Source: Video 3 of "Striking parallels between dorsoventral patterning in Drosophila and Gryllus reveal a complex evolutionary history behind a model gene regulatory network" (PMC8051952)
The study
The authors ask how the BMP and Toll signalling pathways pattern the dorsal-ventral axis of the cricket embryo. They knock down pathway components by parental RNAi (double-stranded RNA injected into adult females, whose eggs are then studied) and follow development by live imaging and marker staining.

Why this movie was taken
It is the long-term recording of one egg after knockdown of the BMP receptor Gb-tkv (label tkv RNAi). The mother carried the pXLBGact Histone2B:eGFP transgene, so nuclei are marked by eGFP, shown in grey/white. There is a single panel with one whole egg, anterior to the left and ventral down; no control egg is shown. Filming starts at the uniform blastoderm stage (egg stage 2). The printed clock runs from 0 to 144 h, which works out at about 0.5 h per distinct frame. Eggs were filmed under oil at 25–27°C and image stacks were projected. No scale bar is given.

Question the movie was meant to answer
How does a cricket embryo develop over six days when the BMP receptor is knocked down, in terms of where nuclei lie, how tissues move and what form the embryo takes?

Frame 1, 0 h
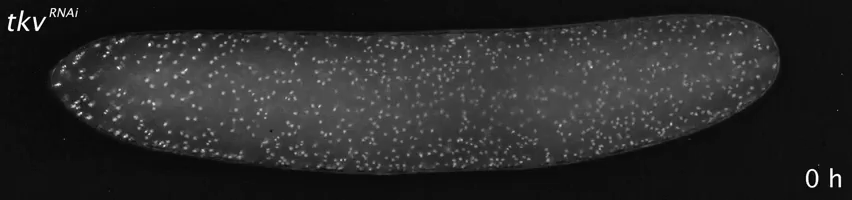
The egg is at the uniform blastoderm stage: its nuclei have reached the periphery of a large yolk mass and spread over the whole surface, but have not yet sorted into embryonic and extraembryonic territories. Histone2B:eGFP marks the nuclei, which lie well separated from pole to pole and from dorsal to ventral. They look more closely packed along the ventral margin, though the projection of the curved surface exaggerates this. The brightest, most compact nuclei lie mostly in the anterior third, several in close pairs; they are probably condensed for mitosis or newly divided, suggesting that divisions continue.

In normal cricket development, nuclei in the posterior and ventrolateral egg move together and condense into a germ anlage, while anterior nuclei, and eventually dorsal ones, end up sparse, enlarge and become serosa, an extraembryonic envelope. The germ anlage later forms the germband, which elongates, segments and moves through the yolk. Toll signalling promotes ventral fates, and BMP signalling, received through Tkv, promotes dorsal fates and restrains neurogenic ectoderm.

Maternal RNAi against Gb-tkv should leave cells less able to read the BMP signal, so the test is whether dorsal cells behave like more ventral ones, in both movement and fate. Nothing here yet distinguishes this egg from an untreated one; the receptor loss may only show when the nuclei begin to rearrange.

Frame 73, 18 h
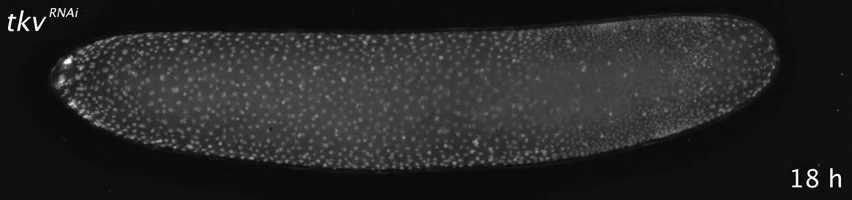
The blastoderm is sorting into two populations, a dense posterior one and a sparser anterior one, and the dense one includes dorsal cells. Divisions dominate the first hours: the nuclei visible on this face rise by about half between 0 and 8 h, with close anterior pairs that look like recent mitoses, and then stop increasing. Spacing evens out, and by 18 h many anterior and central nuclei are larger, as expected of serosa.

In the posterior, small nuclei crowd along the dorsal side from about 6-9 h; by 18 h densely packed nuclei occupy both dorsal and ventral flanks and meet in a band across the side of the egg, while the extreme posterior tip stays sparser. This is not yet a sign of Tkv loss: control eggs from the same study also pack nuclei along the posterior dorsal margin at 15-18 h and keep a sparse tip. What should differ is the next step, when normal dorsal and lateral tissue condenses ventrally; cells missing the BMP cue may instead keep the germ anlage wrapped around the egg. Local division and movement could both raise density, and fate is not marked.

Bright clumps form at the anterior pole by about 8 h and persist, perhaps aggregated or dying nuclei.

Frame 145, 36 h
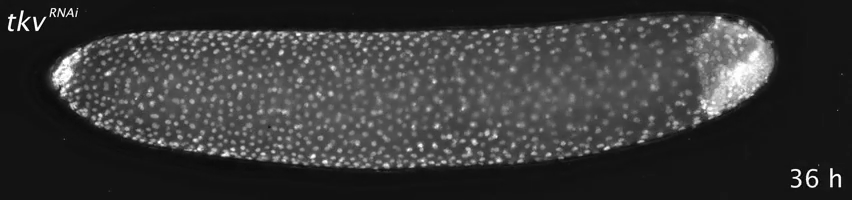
The germ anlage contracts into the posterior pole while the serosa spreads behind it. From about 24 h a boundary separates large, sparse serosal nuclei from the posterior tissue and moves toward the pole by about a fifth of the egg's length, fastest at 27-33 h and then slowing. It lies almost straight across the egg, so dorsal and ventral edges retreat nearly together, the dorsal edge slightly ahead. In control eggs of the same study this front moves only about a twentieth of egg length over a similar period, while the dorsal flank clears and the tissue narrows ventrally. Here the dorsal flank stays in the anlage, which is the first clear sign that dorsal cells with less Tkv join the condensation instead of becoming extraembryonic.

Some asymmetry remains: small nuclei pack most densely on the ventral-posterior side, while the side and dorsal part of the cap look hazy. Tightly packed small nuclei can still be made out along the dorsal edge of the haze until about 27 h, and its dorsal profile is bright, so it is probably crowded embryonic epithelium out of focus, though thin amnion-like tissue isn't excluded; the sparse larger nuclei within it may be yolk nuclei beneath. At 33 h nuclei line up along the serosal edge, and by 36 h large nuclei lie over the cap, probably serosa starting to enclose the embryo. A pull from the contracting tissue and active serosal spreading could both drive this.

The anterior clump enlarges and brightens sharply at 21-24 h, then persists; its identity remains uncertain.

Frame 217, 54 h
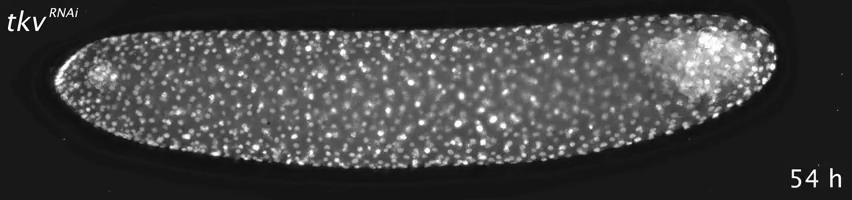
The serosa closes over the embryo, and the embryo leaves the egg surface, folding as it sinks into the yolk. From 39 to 42 h the dense tissue draws away from the ventral margin and large serosal nuclei fill in outside it; by 54 h they also cover the posterior pole. Curved bright ridges that change from frame to frame are probably overlapping folds of a crowded epithelium.

From 42 h the tissue advances slowly toward the anterior, mostly on the dorsal side, and the hazier part moves with it, as expected of attached embryonic or amnion-like tissue. A control embryo in the same study also leaves the posterior pole at about 43-46 h and folds into a compact shape as it sinks, so the timing and compactness here are close to normal. The difference is the outline: at 36-43 h the control is a flat plate with broad head lobes and a narrower trunk, whereas this embryo is a crumpled mass without recognisable head lobes or trunk. That fits a condensation in which dorsal cells were included and the tissue did not narrow ventrally.

Many mid-egg nuclei brighten, perhaps through polyploidy of serosal or yolk nuclei or reporter build-up. From 48 h part of the anterior clump leaves the pole as a small round cluster, so it is not simply static debris.

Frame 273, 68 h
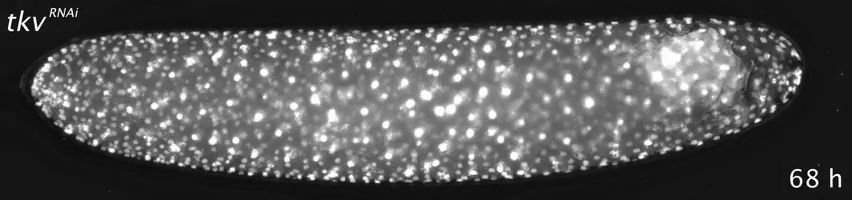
The embryo gathers into a compact mass and withdraws from the posterior pole. Until about 61 h its lobes and folds shift, and a gap occupied by sparse serosal nuclei widens behind it; then it nearly stalls. By 63-68 h its posterior margin is smoother, bordered by a dark cleft, perhaps where the tissue has separated from the overlying serosa. The persistent dorsal bright patch is probably thick or folded tissue. No elongated axis or segments are visible, but a control embryo of the same study is also only a hazy patch near the dorsal side at 57-62 h, because it lies deep in the yolk. So this view can't yet show whether axis formation has failed.

The large nuclei seen through the middle of the egg keep enlarging and brightening, while the serosal nuclei in profile at the egg's edge stay about the same size. The growing ones are therefore more likely yolk nuclei than serosa, possibly becoming polyploid, although blur and reporter build-up also enlarge them. The anterior cluster breaks up by about 63 h and the polar crust loosens into separate small nuclei, so it was at least partly aggregated cells. The egg also lengthens by about 7% and widens between 58 and 68 h, probably from water uptake, so extraembryonic physiology may continue despite the abnormal embryo.

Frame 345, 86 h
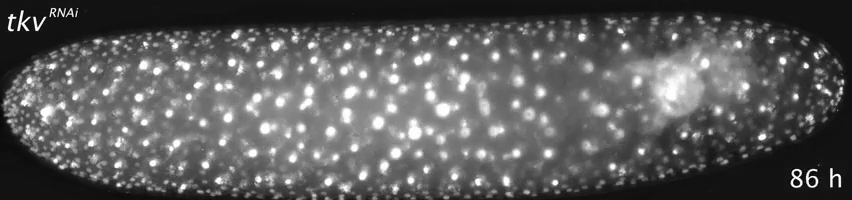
The embryo sinks further into the yolk and rounds up instead of visibly lengthening. The sharp folds and posterior cleft present at 68 h fade by 71-74 h, and the tissue blurs beneath crisp serosal nuclei, as expected if it is leaving the surface. The dense part shifts from the dorsal side toward the egg's midline and slightly forward. From 77 h a smooth, convex edge appears, and by 86 h this part is a near-spherical mass, perhaps an epithelium curling closed. Hazy material remains posterior and dorsal to it, possibly amnion-like or trailing embryonic tissue. No segmented germband is visible, so the mass fits failed axis formation after loss of Tkv, though blur hides deep structure and dying cells are possible.

The egg grows by nearly a tenth in length, fastest before about 77 h and then plateauing; it also widens until about 76 h, when its ventral margin leaves the view. Water uptake remains likely, although its source under oil is unclear. The serosa stays continuous over the enlarged egg, with nuclei more widely spaced posteriorly, and the anterior crust keeps dispersing. The extraembryonic tissue therefore appears viable despite the abnormal shape of the embryo.

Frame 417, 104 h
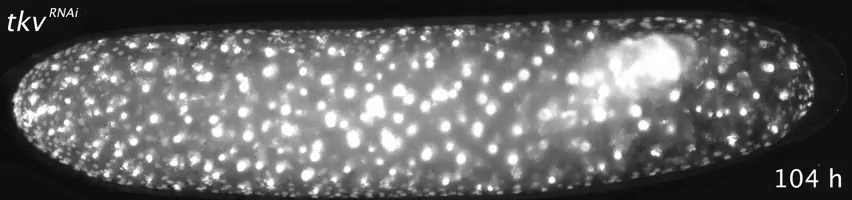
The embryo rearranges again and returns toward the surface, so the sphere at 86 h was a passing shape. It loosens into an irregular, angular mass by 95 h, then becomes a smooth-edged dome by 98-101 h, as if an epithelium were bulging around a cavity or yolk. It shifts dorsally and slightly anteriorly, fastest after 98 h, and is much brighter by 104 h; compaction and less overlying yolk probably both contribute, so this need not mean more cells. No elongated, segmented germband is visible.

From about 98-100 h, most clearly at 101-104 h, the egg contents pull away from the shell, mainly posteriorly, leaving its faint outline beyond serosal nuclei that still cover the retracted pole. This is probably a normal serosal step: in a control egg of the same study, filmed by transmitted light, the serosa also detaches from the posterior pole, more than a day before katatrepsis, the later movement that brings the embryo out of the yolk. So the serosa seems to keep its schedule around a misshapen embryo, and katatrepsis itself need not have begun. Shrinkage from water loss or failing tissue remains possible.

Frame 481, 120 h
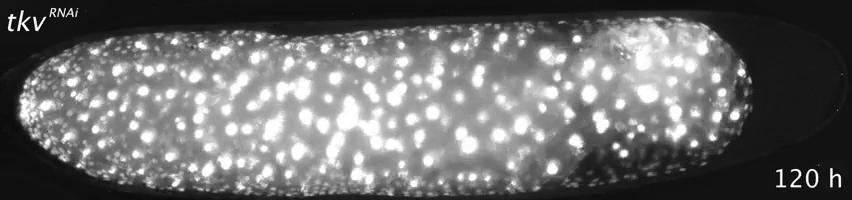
The egg contents keep pulling away from the posterior shell, shortening by nearly a tenth, while the anterior end hardly moves. Retraction continues throughout and is quickest near the start and after 117 h. Serosal nuclei still cover the withdrawn, blunter pole and lie closer together there, so the envelope appears unruptured. That is expected at this step: a control egg of the same study also keeps its serosa closed over the detached pole for more than 30 h before the embryo emerges, although the space behind it stays smaller than here. Shrinkage from water loss or failing tissue is still possible.

The embryo's forward movement stops. The compact dorsal mass drifts slightly posteriorly until about 112 h, and the retreating pole catches up with it. From 115 h it loosens, and by 120 h it is a dimmer haze spread through the posterior end, so its earlier compaction was temporary. It may be unfolding, sinking or breaking down; the nuclear label cannot distinguish these. A dark cleft widens ventrally and a sharp oblique border now separates this region from the yolk, suggesting that the yolk has withdrawn anteriorly. No body axis or segments are visible.

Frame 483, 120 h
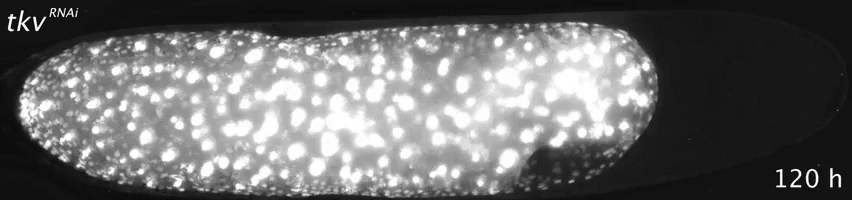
The egg contents contract sharply toward the anterior. They lose roughly an eighth of their remaining length in a single recorded step, more than in the previous 16 h, while the anterior pole hardly moves. The step is nominally half an hour, and the nuclei near the anterior pole are displaced about as little as over an ordinary step, so this looks like an abrupt contraction rather than many unrecorded hours.

Serosal nuclei still line the rounded posterior edge, and those behind the yolk border crowd together as that region shortens. This fits a serosa pulling from its posterior end without visibly opening. The serosa of a control egg detaches in the same place, but its posterior space stays much smaller than this one before the embryo emerges, so the extent here is abnormal; passive shrinkage remains possible. The shell keeps its outline, which argues against whole-egg collapse; fluid has probably passed from the contents into the space behind them.

The dorsal-posterior haze becomes a bright, merged patch, probably through crowding, although brightening across the whole egg suggests changed imaging too. The ventral cleft persists and is carried forward. No segmented axis is visible.

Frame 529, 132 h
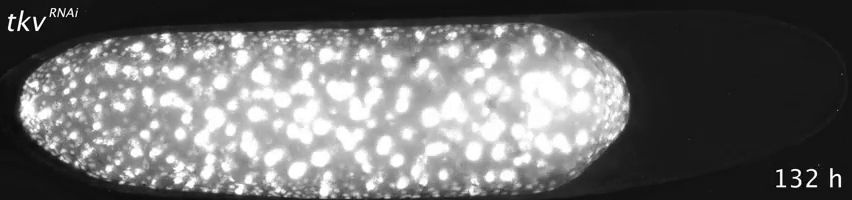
The contraction largely stalls and the contents reshape around a newly visible posterior cap. They shorten by about 4% in the first 2 h, then hold nearly constant length while the blunt pole tapers. Yolk probably refills the ventral cleft, which is gone by 122 h, and the dorsal indentation smooths out.

From about 124 h, small nuclei form a dense sheet over the pole, outside the large nuclei, and crowd further by 132 h. This could be contracting serosa, or embryonic or amnion-like epithelium gathering there; a nuclear label cannot tell which. The large nuclei change arrangement repeatedly beneath it, as expected of yolk nuclei carried by flowing yolk. The embryo itself can no longer be told apart from the bright, crowded posterior yolk.

Continued movement argues against a wholly dead egg. The serosa has now stayed closed for about 33 h since it left the posterior shell, close to the interval after which a control embryo of the same study emerges. If the extraembryonic schedule is intact, opening should be near, though nothing here shows it starting.

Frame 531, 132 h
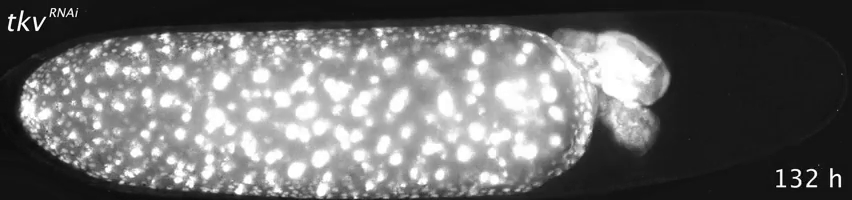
The embryo emerges from the posterior end of the yolk into the space behind it, within one recorded step. Two joined lobes now sit outside, attached at the dorsal-posterior side: a large, intensely labelled one with a smooth, paler outer layer, and a dimmer, granular ventral one. This resembles the emergence step of katatrepsis, when the extraembryonic membranes normally open at the posterior and the contracting serosa draws the embryo out. An opening therefore probably forms, though I can't see it; built-up pressure could also have expelled the tissue. The timing fits katatrepsis: emergence comes about 33 h after the serosa left the posterior shell, and a control egg of the same study takes nearly as long and also releases its embryo abruptly.

The yolk loses about 6% of its length and its pole blunts, as expected if tissue left it. It does not spill, and small nuclei still line its posterior edge, so the polar sheet present earlier was not simply the embryo. The lobes show no segments or appendages: katatrepsis-like movement seems to survive reduced Tkv although axial form does not. The yolk's nuclear pattern changes no more than over any half-hour step, so the emergence probably took half an hour or less.

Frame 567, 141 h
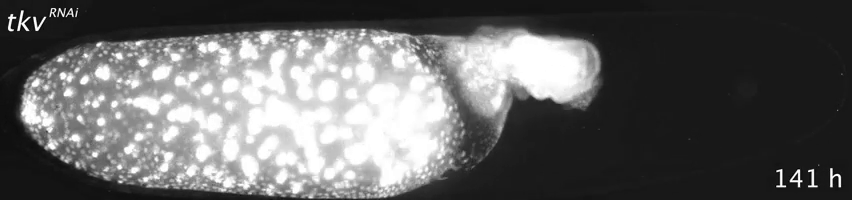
The extraembryonic tissue resumes contracting and tows the embryo anteriorly. Until about 139 h the body behind the fixed anterior pole shortens only slightly, while the yolk, with its large nuclei, withdraws from the posterior cap. Then, at 139-140 h, the body loses about 5% of its length in one half-hour step and keeps shortening; between 138 and 141 h it loses roughly an eighth in all. The emerged lobes, still attached dorsally, follow it forward instead of being pushed further out, which weakens the pressure-expulsion alternative.

The yolk's retreat exposes a thin-walled cap with small, sparse nuclei and dense tissue dorsally, continuous with the embryo. It could be amnion stretched between the embryo and the contracting serosal edge, as in normal katatrepsis, but serosa over a fluid pocket would look similar. Large nuclei crowd in the posterior yolk, as expected if it is being compressed.

The granular ventral lobe tucks against the larger one and becomes mostly hidden by 141 h. No segments or appendages appear. A control embryo of the same study extends to the posterior shell within about 2 h of emerging, but 9 h after emergence here the posterior space is still empty. So with reduced Tkv, katatrepsis-like contraction still acts on a misshapen embryo, but the embryo does not unfold into the space.

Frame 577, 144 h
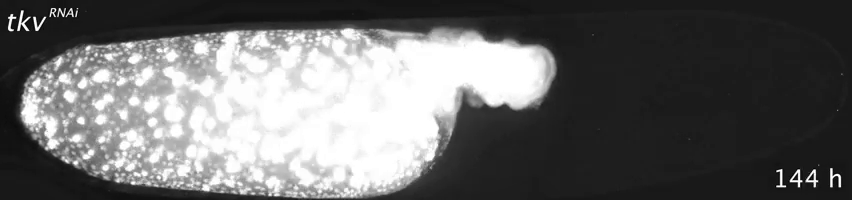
The extraembryonic tissue keeps contracting toward the anterior and pulls the embryo steadily with it. The body behind the fixed anterior pole shortens by about a ninth in 3 h, similar to the previous interval, but now mainly because the thin-walled cap closes down onto the yolk, whose posterior edge retreats only slightly. The cap's wall probably contracts or recoils while fluid passes out behind it; amnion and serosa still can't be told apart. The large nuclei merge into a saturated patch posteriorly, consistent with further crowding of the yolk, but saturation rules out reading this as more nuclei.

The embryo stays attached dorsally and moves as one piece, without visibly turning or spreading around the yolk as in normal katatrepsis. Its smooth outer layer persists, while the granular part becomes still less exposed. The scalloped ventral edge is probably folding; its few bumps aren't evidence of segments. As the movie ends, this tkv-depleted egg still shows katatrepsis-like contraction, but no recognisable body axis.

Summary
BMP signalling, received through Tkv, normally keeps dorsal blastoderm cells from behaving like ventrolateral ones. In this tkv-depleted egg, nuclei covered the yolk uniformly at 0 h. By 18 h dense nuclei occupied both dorsal and ventral posterior flanks, as they also do in control eggs of the same study. The difference came at 24-36 h: the control clears its dorsal flank and narrows ventrally, but here the germ anlage contracted to the posterior pole behind a nearly straight serosal boundary. Dorsal cells therefore probably joined the condensation. Between 39 and 54 h the embryo left the surface at about the normal time, but as a crumpled mass without head lobes or trunk, and serosal nuclei covered the pole. It then sank and changed shape repeatedly (a near-sphere at 86 h, a bright dome at 104 h) without visibly elongating or segmenting. From about 98-100 h the serosa withdrew from the posterior shell, abruptly at the 120 h reading. At the 132 h reading a lobed embryo emerged posteriorly within about half an hour, and by 144 h contracting extraembryonic tissue had towed it anteriorly. This resembles katatrepsis acting on a misshapen embryo.

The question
With Tkv depleted, the anlage keeps its dorsal part and contracts almost symmetrically to the pole (24-36 h). The embryo internalises as a crumpled mass (54 h), never shows a recognisable axis, and emerges as an unsegmented lump (132-144 h) that does not extend into the posterior space as a control embryo does. The serosa forms, and late contraction persists. The movie answers the descriptive question clearly for early nuclear positions and surface movements, but only partly for final form, because depth, blur and saturation hide structure; while in the yolk, even a control embryo looks like a hazy patch. It does not show whether dorsal cells acquired ventrolateral or neurogenic fate. With one egg and no fate marker, attributing these defects to Tkv loss depends on outside comparison; eggs depleted of the ligand Gb-dpp2 in the companion movies show a similar near-symmetric condensation, which supports it.

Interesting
1. The serosal schedule survives without a normal axis. The serosa leaves the posterior shell about 33 h before the embryo emerges, close to the 31-33 h of a control egg, so extraembryonic tissue may time and power these steps independently. I am fairly confident of the order and interval, less of the mechanism; the posterior space is larger than in the control, so water loss may contribute. A Toll-depleted egg in a companion movie detaches its serosa without an embryo emerging. Test: label serosa, amnion and actomyosin, image beside controls, and ablate or relax the serosa.

2. A bright anterior clump forms by 8 h, enlarges at 21-24 h, sheds a round cluster from 48 h and breaks up by about 63 h. It could be aggregated serosal cells, yolk cells or dying nuclei; I am unsure which, or whether it depends on Tkv. Test: track nuclei in control and tkv RNAi eggs with death and serosal markers.

3. Large nuclei inside the egg brighten and enlarge (54-86 h) while serosal nuclei in profile at its edge do not, and the large ones later shift beneath small surface nuclei (from 124 h). They are probably yolk nuclei, perhaps polyploid; this is moderately likely, since blur, reporter build-up and saturation also enlarge nuclei. Test: measure DNA content and EdU uptake in optical sections with lineage markers.

